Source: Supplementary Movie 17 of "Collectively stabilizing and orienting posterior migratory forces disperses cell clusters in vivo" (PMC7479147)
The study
The authors use two-photon imaging of living Drosophila embryos to study how primordial germ cells (PGCs), which first sit as a tight cluster inside the endoderm, come to separate and migrate individually. They compare wild type with mutants lacking Tre1, a G protein coupled receptor that earlier work implicated in this process.

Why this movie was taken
It follows the cell-cell adhesion molecule E-cadherin in single tre1 mutant PGCs. Mutant PGCs carrying E-cadherin-3xGFP (a knock-in tag) and lifeact-tdTomato (F-actin) were transplanted into tre1 mutant embryos that express only lifeact-tdTomato, so only transplanted cells carry the GFP tag. The panels are not labelled; from the described markers, the left (grey) should be lifeact-tdTomato and the right (green) E-cadherin-3xGFP in the same field. Printed clock 0 to 22 min, 12 frames, so about 2 min apart. No scale bar is visible; whether it is a single plane or a projection is not stated.

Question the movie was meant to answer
How is E-cadherin distributed in a tre1 mutant PGC, and does its distribution or level change over time?

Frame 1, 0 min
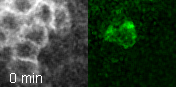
Primordial germ cells (PGCs) hold together in their cluster partly through E-cadherin, which binds E-cadherin on neighbouring cells and links through catenins to cortical actin. Earlier work showed that, in wild type, Tre1 signalling polarizes PGCs, with E-cadherin shifting toward the tail and its overall level falling as the cells disperse; without Tre1, most stay clustered. The experiment asks whether a mutant PGC still redistributes or loses E-cadherin. Because the host PGCs' own E-cadherin is untagged, the GFP reports only the donor cell's share of each junction.

At the start, the PGCs are packed together, each outlined by cortical F-actin around a dim interior, with shared borders bright. The tagged signal matches a PGC at the cluster's edge, still touching its neighbours and with one side facing darker surrounding tissue. Its E-cadherin runs around much of the periphery, including the exposed side, so it is not confined to a tail facing the cluster. It is uneven, though: the strongest patch lies near a neighbouring PGC and a second on the cluster-facing side, probably junctional E-cadherin, although vesicles near the membrane or a second, partly sampled donor cell could contribute. One frame cannot show whether this pattern is stable.

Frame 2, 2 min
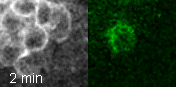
The donor PGC stays in the cluster but its E-cadherin pattern shifts within two minutes, so the starting hotspots were not fixed. The strong patch beside its outer neighbour is gone, and the tagged signal is now a patchy ring around one rounded cell. This weakens the earlier idea of a second donor cell. E-cadherin is now strongest on the cluster-facing side, ending close to a corner between PGCs where F-actin has become very bright, but it persists more weakly on the exposed side. This is a mild bias, not a tail-restricted pool.

Neighbouring PGCs also change outline, two of them bulging toward the surrounding tissue without separating, so cortical activity evidently continues without Tre1. The bright corner may reflect actomyosin tension, or simply two cortices overlapping. Endocytosis or lateral movement could have dispersed the lost patch, but cell rotation or a focus shift would look similar, so the dimmer peak does not yet show E-cadherin loss.

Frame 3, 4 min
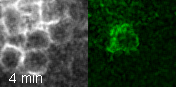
The donor PGC is becoming more tightly fitted into the cluster rather than leaving it. Its round outline turns angular, flattening on the underside where a neighbouring PGC now sits directly against it, while another PGC abuts its outer flank, leaving only a small sector facing the surrounding tissue. Adhesion between cells and cortical tension together could produce such packing, although a slight focus shift might bring these neighbours into view.

E-cadherin remains strongest on the cluster-facing half, in a broad band reaching the corner shared with the lower neighbours. It also persists on the outer flank as a thin arc, so the bias is stable over two frames but still incomplete. The overall signal is no weaker, arguing against rapid loss after the first hotspot vanished. F-actin has changed differently: the donor's outer cortex dims while a neighbour below gains a very bright rim. Actin therefore probably remodels without moving E-cadherin into a tail. The faint E-cadherin spur between the lower neighbours could be a membrane tether or noise.

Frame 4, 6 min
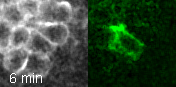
The donor PGC has deformed into a wedge between its neighbours, and its E-cadherin now concentrates sharply at the narrow end pointing into the cluster. That end meets several PGCs at one corner, where the tagged signal is the brightest so far. E-cadherin also lines a thin, straight border with the rounded outer neighbour, so the former outer arc has become, or was already, a cell-cell contact. The straightness suggests a junction under tension. Weaker signal continues along the other sides, including the outward end, and it has risen there too. The cluster-facing side is therefore still only about 1.5 times brighter than the outward side: E-cadherin has gathered into a sharper peak, rather than the cell becoming more polarized overall.

Flow of E-cadherin toward the inner end, or clustering by binding to neighbours there, could build this patch. A folded or tilted membrane, or a focus shift, could also brighten it. Either way, nothing suggests loss. Very strong F-actin also lies along the border between two lower neighbours, but E-cadherin there would be untagged; around the donor itself, the E-cadherin-rich sides tend also to be rich in F-actin, as expected of junctions coupled to the cortex. The faint spur is gone, arguing against a lasting tether.

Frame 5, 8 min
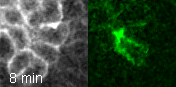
The donor PGC stays wedged between its neighbours with its E-cadherin still gathered at the inner end, so the peak that formed by 6 min has lasted. The tagged signal now runs from that peak down the border with the lower neighbours, where a strong F-actin arch has appeared. The border with the outer neighbour has become patchier, and the end facing the surrounding tissue is fainter. The cluster-facing side is now nearly twice as bright as the outward side, a larger bias than at 6 min, probably because E-cadherin is stabilised by binding at contacts or carried inward by cortical flow.

The donor stays attached, and the bright peak gives no sign of overall loss. Around the donor, E-cadherin and F-actin are both stronger on the cluster side than on the outward side, but the match is loose: F-actin at the E-cadherin peak is only moderate, and actin from the touching neighbours is included. Neighbouring outlines changed enough that rearrangement or a focus shift may explain part of the dimming outward. A faint line lies along the very bright F-actin border between two outer PGCs away from the donor, so it may be tdTomato bleed-through rather than E-cadherin.

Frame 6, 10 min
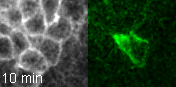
The donor PGC keeps its E-cadherin bias toward the cluster, but the compact inner peak has spread out. Tagged E-cadherin now fills a broad wedge at the inner end and extends along straight borders with the lower and outer neighbours. It could be spreading along contacts or entering vesicles near the membrane, although an obliquely sectioned contact would also look filled; the sharper cell outlines here suggest a modest focus shift. The dimmer peak therefore does not show loss.

The side facing surrounding tissue is now clearly outlined by cortical F-actin yet carries only a thin E-cadherin rim. Its weak signal is thus unlikely to be just a missed edge, which strengthens the case for a real but incomplete bias. The donor has widened at this end without detaching.

Between the two outer PGCs, the bright F-actin has shrunk to a small patch and the faint line in the E-cadherin channel has shifted with it, supporting tdTomato bleed-through.

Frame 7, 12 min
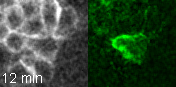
The donor PGC is still attached to the cluster and keeps its E-cadherin on the sides that meet other PGCs, now in a clearer V around its inner end. The filled wedge has resolved into a bright border around a darker interior, so much of it was probably an obliquely cut contact, although vesicles returning to the membrane are possible. The lower border carries a thick patch, while the side facing surrounding tissue has little E-cadherin despite visible, weak F-actin. The cluster-facing side is about twice as bright as the outward side, the strongest bias so far. There is no loss: the tagged signal has crept up to about 1.4 times its value at 0 min, through more membrane in the section, a brighter level of focus, or delivery of E-cadherin to the surface.

The neighbours have rearranged or shifted in focus: the large rounded cell below is replaced by smaller profiles and a bright F-actin bar that lacks tagged E-cadherin, as expected of a border between untagged host cells. Along the donor's upper border E-cadherin and F-actin overlap. The faint line between outer PGCs again follows F-actin, but the lower bar shows no equivalent, leaving bleed-through likely but unproven.

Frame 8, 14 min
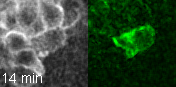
The donor PGC pushes its outer end into the surrounding tissue while its inner end stays anchored among its neighbours, so it elongates without leaving the cluster. Its outward end is now rounded and lies farther out, and tagged E-cadherin traces it more continuously than at 12 min. The bias toward the cluster has slackened only slightly, with the inner side still about 1.7 times brighter than the outward side. E-cadherin thus stays enriched at the rear of this push without being confined there. The total tagged signal is again a little higher, about 1.5 times that at 0 min, so the stretch involves no visible loss.

The V of junctional E-cadherin has broken up into a short, bright segment at the inner tip, against a rounded PGC, and a patchy upper border with a band reaching across the cell. That band could be a folded or oblique contact, or internalised E-cadherin. The lower neighbour no longer lies along much of the donor's underside, where E-cadherin is now thin, consistent with contacts stabilising it. There, a small E-cadherin loop coincides with bright F-actin knobs, probably a bleb or retracting contact. Neighbours changed so much that a focus shift may contribute.

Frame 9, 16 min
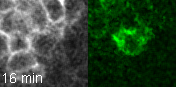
The donor PGC has rounded up and stopped extending outward, still attached to its neighbours, so the push at 14 min did not become an escape. Its clear outer rim lies closer in, with only a ragged, faint E-cadherin signal beyond, and the small loop and F-actin knobs underneath are gone. Retraction of a short-lived protrusion or bleb would fit, but so many neighbours changed outline that a focus shift is a strong alternative.

E-cadherin remains strongest at contacts: a thick patch on the inner side, where a neighbouring PGC has a bright F-actin border, and another along the upper border, also near enriched F-actin. Adhesion coupled to cortical actin probably stabilises both. Weaker E-cadherin runs along the exposed underside and outer side, so the inward bias persists but is milder than before, about 1.5-fold. Along those exposed sides the donor's cortical F-actin has become very faint while E-cadherin stays, so this membrane keeps E-cadherin without a strong actin rim in this section. The tagged signal is grainier but only slightly dimmer than at 14 min, which is too small a change, with the focus uncertain, to count as loss.

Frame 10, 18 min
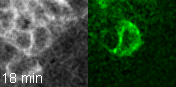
The donor PGC remains firmly joined to its inner neighbour, but its E-cadherin no longer clearly favours the cluster: it now surrounds nearly the whole cell. A narrow, bright band follows the F-actin-rich border with that neighbour and ends in a spot at their lower corner, as expected of a junction stabilised by adhesion and cortical actin. A nearly equal signal curves along the outer side and broadens on the lower, exposed side, where F-actin is weaker. E-cadherin therefore persists on membrane without an obvious PGC partner. Either nothing clears it from there, or it is bound to unlabelled endoderm; in other work E-cadherin foci form where germ cells touch gut cells as they cross the midgut (PMC13273321).

The inward bias, present from 2 to 16 min, is thus almost gone because the outward side has brightened, not because the inner side has lost E-cadherin. The total signal is about the same as at 16 min, so this looks like a more even distribution rather than new E-cadherin, though the sharper view and altered neighbours mean a different level may be sampled. The faint line under the inner neighbour follows F-actin, so it could be bleed-through or a thin donor extension.

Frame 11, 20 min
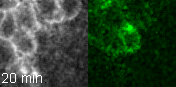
The donor PGC is still beside its inner neighbour, but its E-cadherin has become uneven again. The strongest signal is now a compact patch at its upper end, near a corner where F-actin-rich PGC borders meet. Clustering at a new contact could produce this patch, as could a folded membrane or vesicles close to it. The rest of the donor keeps a thinner, patchy ring that includes the outer and lower exposed sides, so E-cadherin is still not confined to one end.

The long junctional band seen at 18 min is now faint, although the inner neighbour's facing cortex remains rich in F-actin; that actin may belong mainly to the neighbour. The tagged signal has fallen by about a quarter in two minutes, the largest drop so far, back to roughly its level at 0 min. The donor's own outer cortex is also barely visible in F-actin. Because both labels fade on the same cell while the neighbours' outlines change, the section probably passes through another level of the donor. Real cortical weakening with E-cadherin loss is possible, but one frame cannot establish it.

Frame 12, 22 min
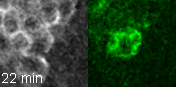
The donor PGC is still in the cluster after 22 minutes, and its E-cadherin has regained a bright, nearly complete ring. The strongest stretches lie at opposite ends: one against the inner neighbour's F-actin-rich border, the other along the outer side facing surrounding tissue, where donor cortical F-actin is visible again. Junctional binding could stabilise the inner pool, but the outer one has no obvious PGC partner, so E-cadherin is probably not being cleared from that end or held in a tail.

The dimming at 20 min is reversed, and the tagged signal is now the highest of the movie, about 1.6 times that at 0 min. That rebound is too quick for new synthesis to be the likely cause, so a change in the level sampled fits better than loss and recovery. Small loops at the inner end and upper outer corner could be membrane folds, blebs or vesicles; the inner one overlaps the neighbour and may be a donor extension.

Across the movie, this mutant cell's E-cadherin is biased toward the cluster from 2 to 16 min, by 1.5- to 2-fold, then spreads to the outward side without declining. One cell without a wild-type comparison in the same movie cannot establish Tre1's role.

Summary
PGCs stay clustered partly because E-cadherin on one cell binds E-cadherin on the next and couples to cortical actin. Earlier work showed that Tre1 lets PGCs polarize and detach from the cluster (reviewed in PMC13273321), with E-cadherin shifting toward the tail. In this tre1 mutant, the donor PGC stays at the cluster's edge for all 22 minutes.

Its E-cadherin starts as an uneven ring that includes the exposed side (0 min), and the first hotspot disperses by 2 min. From 2 to 16 min the cluster-facing side is 1.5 to 2 times brighter than the outward side. Within that period E-cadherin gathers into a peak at the inner end as the cell is wedged between neighbours (6–8 min), then outlines a V of contacts (12 min). Binding to neighbours probably stabilises it there. An outward push at 14 min is not sustained at 16 min. From 18 min the bias is largely lost, as the outward side brightens until E-cadherin surrounds nearly the whole cell (18 and 22 min). Neighbours keep changing outline and cortical F-actin, so the cluster remains active, although focus changes probably explain some differences.

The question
The movie answers this partly. In this mutant PGC, E-cadherin runs unevenly around the whole periphery. It favours the cluster-facing side for about 14 min, most strongly at 12 min, but follows contacts there rather than forming a narrow tail, and it is not held: by 18 and 22 min the outward side is nearly as bright.

The level does not decline. The tagged signal in the section rises to about 1.5 times its starting value by 14 min, drops by about a quarter at 20 min, and is highest at 22 min. The 20 min drop coincides with fading of the donor's F-actin rim, which suggests a change in the level sampled. The rise may also reflect the section, so it is not proof of more E-cadherin. The paper's companion movie, apparently a wild-type donor migrating alone, shows E-cadherin drawn into a trailing stalk for several minutes, with the trailing half up to about 1.6 times brighter, and no obvious fall in signal over its first 14 min. Tail shape, rather than loss of E-cadherin, is therefore the difference visible on this time scale. One cell of each kind cannot show that losing Tre1 causes it.

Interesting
First, E-cadherin builds up on the side facing surrounding tissue (18, 22 min). It may be unbound, or bound to untagged E-cadherin on endodermal cells; E-cadherin foci form where migrating germ cells touch gut cells (PMC13273321). The persistence is fairly certain, the partner unknown. Labelling endodermal membranes and E-cadherin in another colour, or depleting endodermal E-cadherin, would test this.

Second, E-cadherin peaks form and disperse within minutes while cell contacts change (2, 6, 14 min), although the broader inward bias outlasts them. Contacts may capture a mobile pool, although membrane tilt or focus could mimic this. My confidence is moderate. Photobleaching junctional and exposed membrane, with fast full-volume imaging and a membrane marker, would separate these.

Third, the donor seems to push outward at 14 min and round up by 16 min. Mutant PGCs may still make protrusions or blebs that lack persistent direction or cannot overcome adhesion; germ cells with defective E-cadherin do leave the cluster early (PMC13273321). My confidence is low, because the neighbours change too. Volume imaging with a myosin reporter, and lowering E-cadherin in mutant donors, would test whether such pushes become escapes.

